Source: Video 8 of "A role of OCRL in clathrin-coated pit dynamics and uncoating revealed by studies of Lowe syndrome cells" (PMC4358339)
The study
The authors use skin fibroblasts from a patient with Lowe syndrome, which lack the inositol 5-phosphatase OCRL, to ask what this enzyme does in clathrin-mediated endocytosis and in the organisation of actin. Actin comets (tails of F-actin on moving vesicles) had already been reported in such patient cells.

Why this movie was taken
To test whether the actin comets depend on the lipid PI(4,5)P2 of the plasma membrane. One patient fibroblast expresses mCherry-CH-Utrophin, which labels F-actin (shown in grey), the untagged M1 muscarinic receptor, and a PI(4,5)P2 probe that is not shown. The agonist OxoM (10 µM), used to make the receptor trigger PI(4,5)P2 breakdown at the plasma membrane, is added at 1 min 44 s and stays in the medium; the antagonist atropine (50 µM), used to end that signal, is added at 7 min 24 s. Live confocal imaging, single panel; clock in min:s, 0 to 13:00, about 4 s per frame (worked out from the clock and frame count). The length of the scale bar is not stated for the movie.

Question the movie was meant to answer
Do the F-actin structures, including comets, change in number or appearance after OxoM and after atropine, and if so when?

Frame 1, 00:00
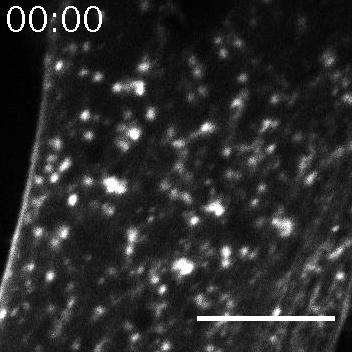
The patient fibroblast is at rest, and without OCRL it carries much of its F-actin in discrete patches. Utrophin's CH domains bind filaments rather than monomers, so each bright focus marks locally polymerised actin: dozens of puncta, several larger clumps and a few short elongated bodies are scattered between a smooth actin bundle along the cell edge and fainter stress fibres on the opposite side.

OCRL normally removes the 5-phosphate from PI(4,5)P2, including on clathrin-coated vesicles as they lose their coats and on early endosomes. Without it, vesicles probably keep PI(4,5)P2 and go on recruiting N-WASP and Arp2/3, which nucleate branched actin; in such patient cells this was already known to build comet tails. The elongated bodies could be comets, but one still frame cannot show propulsion, and some may be neighbouring puncta or actin at clathrin-coated pits.

The experiment tests whether this actin needs a continuing supply of plasma membrane PI(4,5)P2. OxoM-bound M1 receptor should act through Gq to make phospholipase C cleave the lipid, and atropine should let it be resynthesised. Because Gq signalling also raises calcium and activates PKC, recovery after atropine will be informative. This frame is the baseline, before either drug.

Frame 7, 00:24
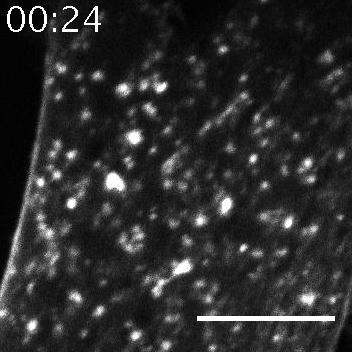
Before any drug, the patient cell is already assembling and dismantling F-actin within seconds, so the baseline is a fast steady state. The brightest body in the lower middle of the cell grows a tail from about 12 s and keeps it. Two clumps nearer the stress fibres become compact heads that shift position with fainter actin trailing behind, and a streak draws out to several times a punctum's length between 16 and 24 s. This strengthens the comet reading for some elongated bodies: Arp2/3 is probably adding branches at a vesicle surface and pushing it ahead of older, disassembling filaments. The streak is less certain, because two aligned structures may have joined.

A pair of foci also opens into a small rosette, perhaps actin around a larger vesicle or several vesicles together. Many other puncta barely move, as expected for actin at pits or on tethered vesicles. The stress fibres look fainter, possibly from a small focus shift. Total patch number is not obviously changed, so OxoM's effect must be judged against this turnover.

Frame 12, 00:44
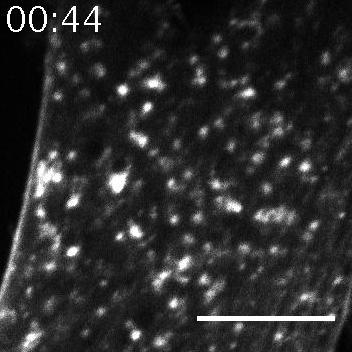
Still a minute before OxoM, the patient cell keeps remaking its F-actin, and individual structures last only tens of seconds. The long streak fades, leaving separate foci along its line and a bright one at its far end by 00:44. That fits a disassembling tail behind a head, or aligned structures that only looked continuous. The lower-middle body with the tail dims and breaks into patches from about 00:36, so its tail was shorter-lived than it first seemed.

Assembly goes on elsewhere: foci beside the cell edge brighten into a dense cluster between 00:32 and 00:36, and a new punctum forms below them. The rosette resolves into two compact foci, which favours separate nucleation sites over a single large vesicle. The brightest clump stays put but gains a thin projection, perhaps from a neighbouring filament structure joining it. Arp2/3 branching and cofilin-type severing probably balance here, since losses and gains offset with no clear net change.

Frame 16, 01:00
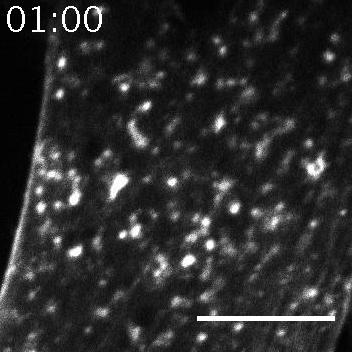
The untreated patient cell is still rebuilding its F-actin within seconds, and single structures now change shape as well as brightness. Above the brightest clump, a short body extends a curved, fainter tail from 00:48 while its brighter end hardly moves. This looks like a comet, but filaments can evidently lengthen without visible propulsion, perhaps because the vesicle is tethered or its actin is slipping.

The brightest clump loses its thin projection by about 00:52, then tapers on the opposite side, so that projection was not a lasting tail; new assembly or a neighbouring focus could explain the reversal. Nearer the stress fibres, a punctum brightens, shifts slightly and opens into a small ring by 01:00, possibly actin around a larger endosome or a curling comet.

The dense cluster beside the cell edge meanwhile separates into individual foci, and two foci near the top fade as others brighten in the cell's centre. Losses and gains still roughly balance, keeping the baseline steady before OxoM.

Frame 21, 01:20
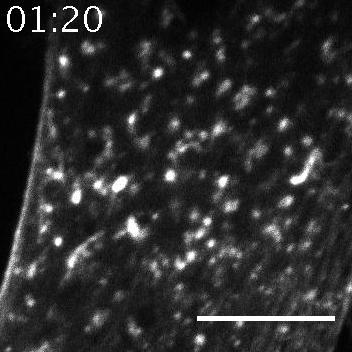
The patient cell, still untreated, now shows its clearest comet. The small ring near the stress fibres persists to 01:08, condenses into a lopsided clump by 01:12, then elongates. By 01:20 a bright head has moved toward the cell's centre, trailing a curved, fainter tail. This favours an actin shell around a vesicle over a curling comet, although the membrane is unlabelled. In reconstituted systems, Arp2/3 networks on beads build up stress until the shell ruptures, and assembly on one side then drives propulsion; that probably happens here.

Nearer the cell edge, a dimming patch gives way to a long, thin streak between 01:12 and 01:16. So abrupt a change may be a comet or filament bundle entering the confocal plane rather than growth alone. The curved body dims along its lower part, leaving a bright focus at its upper bend, so its earlier head-and-tail assignment is uncertain. OxoM will therefore act on a cell still launching comets.

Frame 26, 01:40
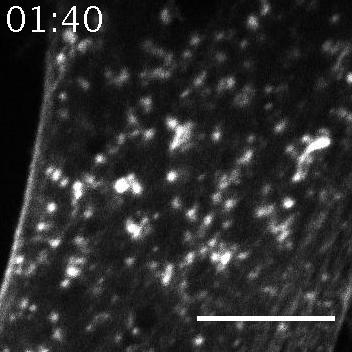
In its last seconds before OxoM, the patient cell still drives comets, and its clearest one appears to reverse. The head near the stress fibres rounds up at 01:24 while its old tail fades. From 01:28 bright F-actin extends back along that tail's path, and by 01:40 the brightest end lies at the far side, with a dimmer tail bending back to the starting point. Arp2/3 assembly has probably shifted to the vesicle's opposite face, though a second vesicle could be launching there. The comet's earlier course toward the centre was therefore short-lived.

The long streak near the cell edge collapses within about 8 s into a patch that later splits into foci, through disassembly or loss from the confocal plane. A central focus lengthens, then fades into scattered patches, while another cluster condenses above it. One compact punctum stays fixed and bright throughout, so turnover differs between structures. Patches remain abundant, giving OxoM an active baseline.

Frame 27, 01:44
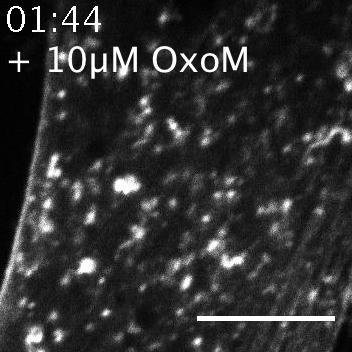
OxoM reaches the patient cell in this frame, and its comets and patches are still as abundant and bright as before, so there is no sign yet of F-actin loss. Receptor, Gq and phospholipase C need seconds to deplete PI(4,5)P2, and filaments already built must then disassemble, so this frame is best read as the last of the baseline.

The F-actin pattern changes far more than in any earlier step: it is only as similar to the previous frame as baseline frames about 24 s apart are. The clock shows 4 s, so recording probably paused for roughly 20 s while the drug was added, and ordinary turnover explains the jump. The cell edge and overall signal are unchanged, which argues against a focus shift.

The body near the stress fibres that reversed before OxoM probably survives as a thin, wavy, dim tail leading away from the cell's centre, as expected of an ageing comet. The Y-shaped central cluster has lost its lower arm, a compact punctum beneath it has gone, and the lower-middle body carries a fine tail, while clumps near the lower edge have strengthened. Across such a gap, however, not every structure can be matched with its predecessor.

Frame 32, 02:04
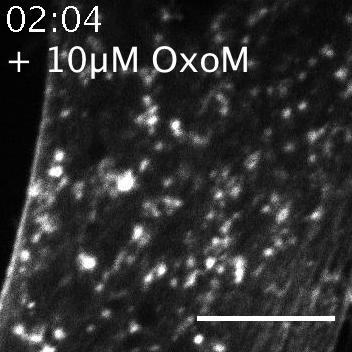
Twenty seconds into OxoM, the patient cell still assembles F-actin, and no general loss of patches is visible. The lower-middle body lengthens its tail, which looks split at 01:52 to 01:56 and then thins into a fine strand while the bright head persists. Two nearby foci become joined by an arch from 01:52, which breaks into patches by 02:04. The angular clump toward the stress fibres condenses to one compact focus, then elongates in a new direction.

The reversed comet disappears: its wavy tail fades gradually to 02:00 and is almost gone by 02:04. Its head lay near the limit of the field and may have left view, so this resembles ordinary tail disassembly more than a drug effect.

In other cells overexpressing M1 receptor, PI(4,5)P2 often falls within tens of seconds. Either depletion is still incomplete here, or N-WASP and Arp2/3 already on membranes keep nucleating for a while; without the lipid probe, this movie cannot decide.

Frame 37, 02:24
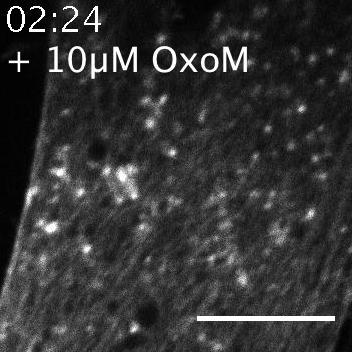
About 36 s of clock time after OxoM, the patient cell abruptly loses patch F-actin, the first net change beyond baseline turnover. Patch signal is near baseline until 02:16, is slightly down at 02:20 and is less than half of it by 02:24. The brightest clump stretches into a bar by 02:20, then splits into dimmer foci. This fits PI(4,5)P2 breakdown withdrawing N-WASP and Arp2/3 activation while existing filaments disassemble.

F-actin rises elsewhere at the same moment. The cytoplasm between patches brightens by about 40% with fine parallel filaments, the smooth bundle along the cell edge dims by about a quarter, and round organelles stand out as dark holes. The edge stays equally sharp, the largest hole keeps its place and the focus beside it stays bright, so a focus shift is an unlikely explanation. Actin is probably being redistributed from patches and the edge into the cytoplasm. In many other cell types a calcium rise does this within seconds, by activating the formin INF2 at the ER while cortical actin disassembles (PMC5140269). Gq signalling should raise calcium here too, though no calcium sensor reports it. The first loss may therefore combine a calcium response with PI(4,5)P2 depletion.

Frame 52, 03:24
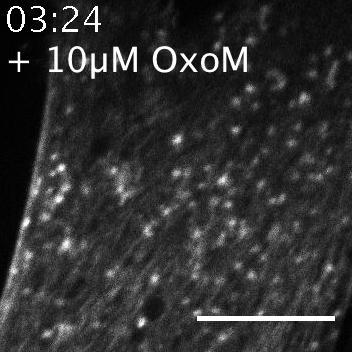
The patient cell empties its patches of F-actin within about 20 s of the onset, then partly rebuilds them while OxoM is still present. Patch signal bottoms out at 02:36 to 02:44, at about a fifth of baseline, while the cytoplasmic haze and fine filaments peak at about one and a half times their earlier level and the edge bundle is at its dimmest. Foci strengthen from 02:48; by 03:12 elongated bodies reappear, and a chain near the cell edge then separates into puncta. By 03:24 foci are as numerous as before but mostly small, with less than half the baseline signal.

The haze now declines smoothly as the edge bundle brightens again. This reciprocal, reversible exchange, with one focus beside a dark organelle bright throughout, favours a real actin reset over a focus shift. Calcium-induced resets in other cells peak in under a minute and reverse within five, with stress fibres less affected than the rest of the cortex (PMC5140269), much as here.

PI(4,5)P2 may also have partly recovered: in hippocampal neurons under continued OxoM, it can recover or oscillate (PMC6113233). Neither calcium nor lipid is shown, so the two causes cannot be separated.

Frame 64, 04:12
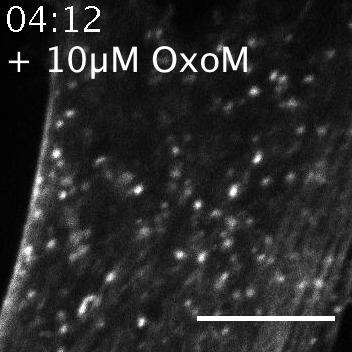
With OxoM still present, the patient cell launches one of its clearest comets, so its propulsive actin machinery is working again. A bright body in the lower cell near the edge elongates from 03:36, and by 03:48 its head has driven toward the cell's interior, leaving a long curved tail. It then stalls. The tail fades from its old end, and by 04:12 the actin is a short hook with its brightest end pointing back toward the start, much like the reversal seen before OxoM.

Arp2/3 activation has therefore resumed at some membranes. Plasma membrane PI(4,5)P2 may have partly recovered, or OCRL-deficient vesicles may hold a pool that phospholipase C reaches poorly. The rebound peaks at about 03:44, at little more than half of the baseline patch signal, and is already declining by 04:12.

Elsewhere, the Y-shaped cluster condenses into two bodies, then mainly one, while the cluster beside the edge thins out. The cytoplasmic haze falls steadily and passes slightly below its baseline level as the edge bundle regains its brightness. That fits a transient actin reset coming to its end better than a focal plane drifting back. Sharper foci against less haze need not mean more actin, and their number falls in this interval.

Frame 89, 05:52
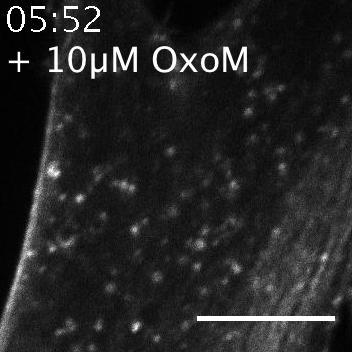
With OxoM still present, the patient cell again loses patch F-actin, this time gradually. The hooked comet is almost gone by 04:28, and by 05:52 fewer, dimmer foci carry about a sixth of the baseline patch signal, although one compact focus in the lower cell stays bright. The stress-fibre region meanwhile grows brighter than at baseline and the edge bundle persists, so bleaching is a poor explanation. Vesicle-associated nucleation is probably weakening while bundled filaments are maintained, consistent with prolonged PI(4,5)P2 depletion. No haze accompanies this loss, so it does not repeat the first, abrupt episode. The earlier rebound was only temporary, which weakens lasting desensitisation as its cause.

Assembly has not stopped: beside the edge a loop of actin forms by 04:52, then a crescent at 05:20 becomes a thin arc by 05:36, possibly a comet tail, and breaks into short pieces by 05:52. Some membranes may retain enough PI(4,5)P2 to activate N-WASP.

The cell is also retracting. Both side margins have drawn inward, by a few per cent of the cell's width in all, and a concave margin opens at the top. Movement toward each other of opposite sides cannot be stage drift; Gq-driven Rho or calcium contractility probably causes it.

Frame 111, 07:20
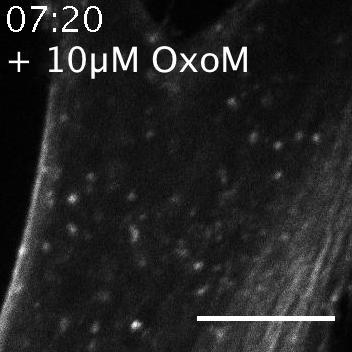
The patient cell continues to lose vesicle-associated F-actin and, just before atropine, reaches its sparsest gradual low under OxoM, with less than a third as many foci as at baseline and under a tenth of their signal. The elongated body and short arc pieces near the edge break up within about 30 s, the clump against the edge shrinks away, and by 07:20 mostly small, separate foci remain, with no long comet tail. Assembly is weakened rather than abolished: a pair of puncta below the edge cluster brightens at 06:52 and dims within about 12 s, and a short body forms in the cell's interior by 07:20. Replacement probably lags behind disassembly as low PI(4,5)P2 limits N-WASP and Arp2/3 activation.

The bright focus near the lower cell border persists, so either its turnover is slow or it keeps its own supply of activators. Stress fibres meanwhile resolve into distinct bundles, and their region is now about 40% brighter than before OxoM, which argues against bleaching or general depolymerisation. Gq-driven Rho may be reinforcing them, or Arp2/3 loss may free actin for formins. The cell edge gets no sharper while they brighten, so focus drift alone is unlikely. Atropine now tests whether the loss is reversible.

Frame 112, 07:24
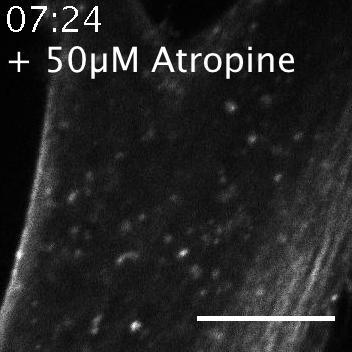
Atropine reaches the patient cell in this frame, and vesicle-associated F-actin is still sparse, so this is best read as the last of the OxoM state. Even once atropine displaces OxoM, the kinases PI4K and PIP5K must rebuild PI(4,5)P2 before N-WASP and Arp2/3 can be re-engaged; in neurons this takes from about a minute after brief muscarinic stimulation to several minutes after long stimulation (PMC6113233).

Residual assembly continues. A short curved body with a brighter end, possibly a small comet, appears below where the interior body lay, a faint focus nearby becomes bright and compact, and two puncta near the lower border give way to one elongated body. Several foci toward the stress fibres dim or vanish, so gains and losses roughly offset and do not show recovery.

As at 01:44, the change equals roughly 24 s of ordinary turnover rather than 4 s, so recording probably paused while the drug was added, and the delay to recovery may be longer than the clock shows. The persistent lower focus and the stress fibres are essentially unchanged.

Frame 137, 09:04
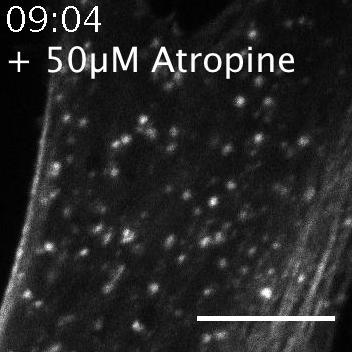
The patient cell rebuilds its vesicle-associated F-actin after atropine, with a lag of about a minute. Foci stay sparse and become dimmer still near 07:56, at less than a tenth of the baseline patch signal, so the low point falls slightly after atropine rather than just before it. A few compact foci strengthen by 08:16 to 08:32, then many brighten across the cell by 08:48, and by 09:04 puncta are plentiful again, with over half the baseline number but only about two fifths of its signal.

The lag fits PI4K and PIP5K resynthesising PI(4,5)P2 before N-WASP and Arp2/3 re-engage. Such regrowth excludes bleaching or cell damage as the main cause of the loss. Atropine also ends calcium and PKC signalling, however, and foci rebounded once under OxoM, so this recovery must last to be convincing.

Most new structures are round. In the lower cell, one focus draws out into a rod between 09:00 and 09:04, the first clear comet-like growth since atropine, so polarised assembly follows the return of foci by well under a minute. The stress fibres remain distinct and only slightly dimmer than at their brightest.

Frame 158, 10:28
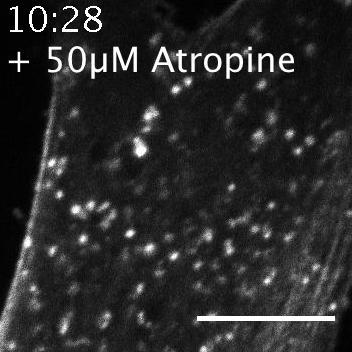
The patient cell sustains its F-actin recovery and again drives comets. Foci remain plentiful and many become brighter, so regrowth has now outlasted the temporary rebound under OxoM, though patch signal is still little more than half of baseline. This supports PI(4,5)P2 resynthesis re-engaging N-WASP and Arp2/3, although the end of calcium and PKC signalling could also contribute.

In the lower cell, the rod of 09:04 lengthens until 09:12 into a streak reaching a clump that becomes a bright short body, while the trail behind fades by about 09:24. Near the cell edge, a rod nears a fixed focus by 09:36; a bright body then sets off from beside it and lengthens away until 09:48, leaving a tail that fades in place by 10:16. Propulsion is therefore back within about 20 s of widespread nucleation. In the upper cell, a clump becomes the brightest body between 10:00 and 10:16, then extends a lobe.

The focus that survived OxoM persists, opening by 09:44 into a short crescent beside a dark organelle. A different bright focus near the stress fibres, formed after atropine, fades by about 10:08.

Outside the edge, small F-actin knobs become clear from 09:28, where none was visible before atropine. Comets may be pushing the membrane out, as they do in another patient cell of this study, but no comet is seen entering them.

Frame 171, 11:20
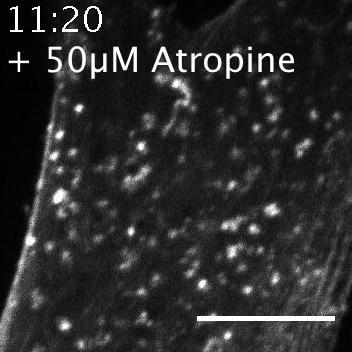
The patient cell now propels its longest comet since atropine, as patch F-actin climbs to about two thirds of its baseline signal. In the upper cell, a short bright body at 11:04 lengthens by 11:12 into a thin streak whose leading end advances toward the cell's top, and by 11:20 a long, bent tail lies behind. Its leading end may have reached a focus already present there, so the final bright tip could combine two structures. A vesicle probably needs enough PI(4,5)P2 to keep N-WASP and Arp2/3 working at one side; longer tails than at 09:12 would fit a supply that is still growing.

Another comet-like streak points toward the stress fibres: aligned foci join by 11:12 behind a bright end, then the tail breaks into patches by 11:20. Chance alignment remains possible. The brightest clump loosens from 10:44 and leaves a compact focus, while two foci below it join into a rod. Outside the cell edge, a small F-actin knob persists to about 11:04, then shrinks.

The stress fibres have meanwhile dimmed nearly to their level before OxoM, so the two actin populations move in opposite directions. Abundant patch actin has now outlasted the rebound under OxoM, making reversible dependence on PI(4,5)P2 more convincing, though ending calcium and PKC signalling could still contribute.

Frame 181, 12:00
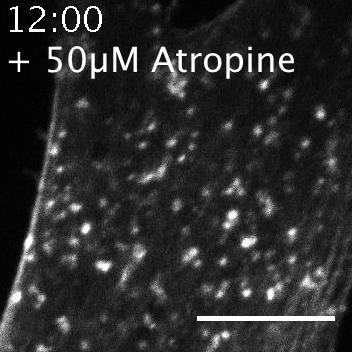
The patient cell keeps its restored F-actin in rapid turnover, with foci still abundant more than three minutes after they returned and patch signal now about four fifths of baseline. The upper comet's tail disassembles within about 12 to 16 s while its bright head lasts longer, then loosens into a diffuse cluster by 12:00, as expected when filaments age behind a nucleating surface.

New comet-like bodies form at the same time. In the cell's centre, a round body at 11:40 elongates by 11:48, and its head then only creeps while a faint tail becomes visible, so assembly probably continues after propulsion slows. In the lower cell, another body extends toward the interior, its far end broad and bright by 12:00, although a second focus may have joined it.

Beside the edge, the brightest clump sprouts several projections at 11:28 to 11:32, then breaks into separate foci. Several clustered vesicles may have launched actin tails together, or the clump's network may have sprung apart. From 11:44, thin projections with F-actin also reach beyond the nearby cell edge, perhaps membrane pushed out by comets. Renewed remodelling on this scale resembles the baseline and strengthens reversibility.

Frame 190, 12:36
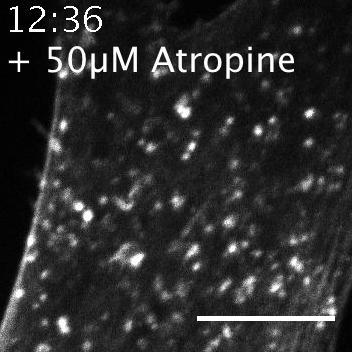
The patient cell keeps relaunching actin comets from stalled bodies, and its foci remain abundant more than five minutes after atropine. In the cell's centre, the stalled comet's tail thins until 12:16. A bright head then sets off from its outer end by 12:24 in a new direction, leaving the old tail as a faint strand, and by 12:36 the head has curled into a hook. Arp2/3 assembly has probably shifted to another part of the vesicle surface, although a second vesicle could have launched there.

The diffuse upper cluster likewise gives rise to a compact bright focus by 12:08, which creeps away from the cell's top, opposite to the earlier comet. In the lower cell, a clump stretches toward a neighbouring head from 12:12, meets it, then loosens into a fan of fading actin, so some large bodies here are joined structures.

The projections beyond the cell edge persist, and by 12:24 the clearest is a thin spike of F-actin rooted at the edge beside a bright focus. A comet pushing on the plasma membrane could make it, but so could ordinary filopodial bundling. Such repeated reactivation suggests that PI(4,5)P2-dependent N-WASP activation is again sustained, but without the lipid probe this remains an inference.

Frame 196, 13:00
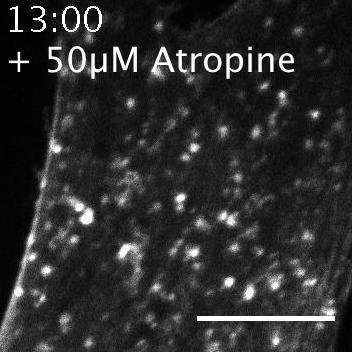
The patient cell ends the movie with abundant F-actin and active comets, more than four minutes after foci returned, so the recovery is sustained. The number of foci is close to baseline and their signal about four fifths of it. In the lower cell, the actin fan and its bright focus loosen into a diffuse clump by 12:44 to 12:52. A new bright head then emerges on the side toward the cell edge, and by 13:00 trails a broad, curved tail. Arp2/3 assembly has probably restarted on one side of a vesicle, though a second vesicle is possible. Beside the edge, two foci become joined by 12:40 into one of the cell's brightest bodies, which hardly moves, so strong assembly need not give propulsion.

Toward the stress fibres, a clump draws out into a long, wavy streak by 12:44, which later thins. Its bright end hardly moves, so it could be a tail from a tethered vesicle or joined foci. The central hook and upper focus meanwhile disassemble, as in baseline turnover, and the stress fibres are back to their level before OxoM.

Taken together, patches and comets decline under OxoM, with a partial rebound, and start to return about a minute after atropine. This supports dependence on PI(4,5)P2, although one cell without its probe signal cannot exclude other Gq effects.

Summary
Without OCRL, this fibroblast probably keeps PI(4,5)P2 on endocytic membranes, where N-WASP and Arp2/3 go on building branched actin. Before OxoM, F-actin patches and comets turn over within seconds to tens of seconds, with gains and losses balanced. OxoM has no clear effect for about half a minute of clock time, and recording probably also paused for roughly 20 s at each drug addition. From 02:20, patch signal falls within about 20 s to a fifth of baseline (02:36 to 02:44), while actin in the cytoplasm rises by about half and the edge bundle dims. The edge stays sharp and organelles keep their place, so this looks like a real redistribution rather than a focus shift. Patches then rebound to little more than half of baseline by 03:44, and a comet runs to 03:48. A slower decline follows, to under a tenth of baseline by 07:20 to 07:56, with small, sparse foci and no long comet, while stress fibres brighten by about 40% and the cell narrows slightly. After atropine at 07:24, foci strengthen from 08:16 and are plentiful by 09:04. Comet-like growth returns from 09:04 to 09:12, and patch signal reaches about four fifths of baseline by 13:00, as stress fibres return to their earlier level. The patch population probably follows the rate of new nucleation, because existing filaments disassemble throughout.

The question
Yes: F-actin foci and comets become fewer, smaller and dimmer after OxoM, and recover after atropine. There are two losses: an abrupt one at 02:20 to 02:40 that partly reverses by 03:44 under OxoM, and a gradual one that reaches its low at 07:20 to 07:56, when the count is about a quarter to a third of baseline. Recovery starts about a minute after atropine, and by 13:00 the count is near baseline and large, tailed bodies are present. Bleaching cannot explain a loss that reverses. The movie answers the question about number and appearance clearly for this cell. It answers only partly whether PI(4,5)P2 is the cause: the slow loss and its reversal fit, but the lipid probe is not shown, Gq also changes calcium and PKC, and this is one cell.

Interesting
1. Actin moves from patches and the edge into the cytoplasm within seconds, and foci then partly rebound under continuous OxoM. In other cells, calcium drives such a reset through INF2 and it reverses within minutes (PMC5140269); PI(4,5)P2 can also recover or oscillate under continued muscarinic agonist (PMC6113233). Confidence is fairly high that redistribution happens and moderate that calcium drives it. Test: image calcium, the lipid probe and z-stacks together, then repeat with BAPTA, after INF2 knockdown, or with a recruitable 5-phosphatase that bypasses Gq.

2. Comets stall, reverse or relaunch in new directions (01:28 to 01:40, 09:36 to 09:48, 12:16 to 12:36). Arp2/3 assembly may switch faces on one vesicle. Confidence is moderate that the actin redirects and low that a single vesicle does it. Test: label vesicle membrane and N-WASP, and image faster in 3D.

3. Stress fibres brighten as patches fade and dim as patches return, while the side margins and the top margin draw in under OxoM. Rho contractility, or competition between Arp2/3 and formins for actin, could explain this. Confidence is fairly high in the opposite trends and low in the cause. Test: inhibit ROCK, or separately Arp2/3, while imaging a RhoA sensor.

4. Small knobs and thin spikes of F-actin appear outside the cell edge only during recovery, clearly from 09:28. Comets may push out the plasma membrane, but ordinary filopodia are possible. Confidence is low. Test: label the membrane and follow comets as they reach the edge.

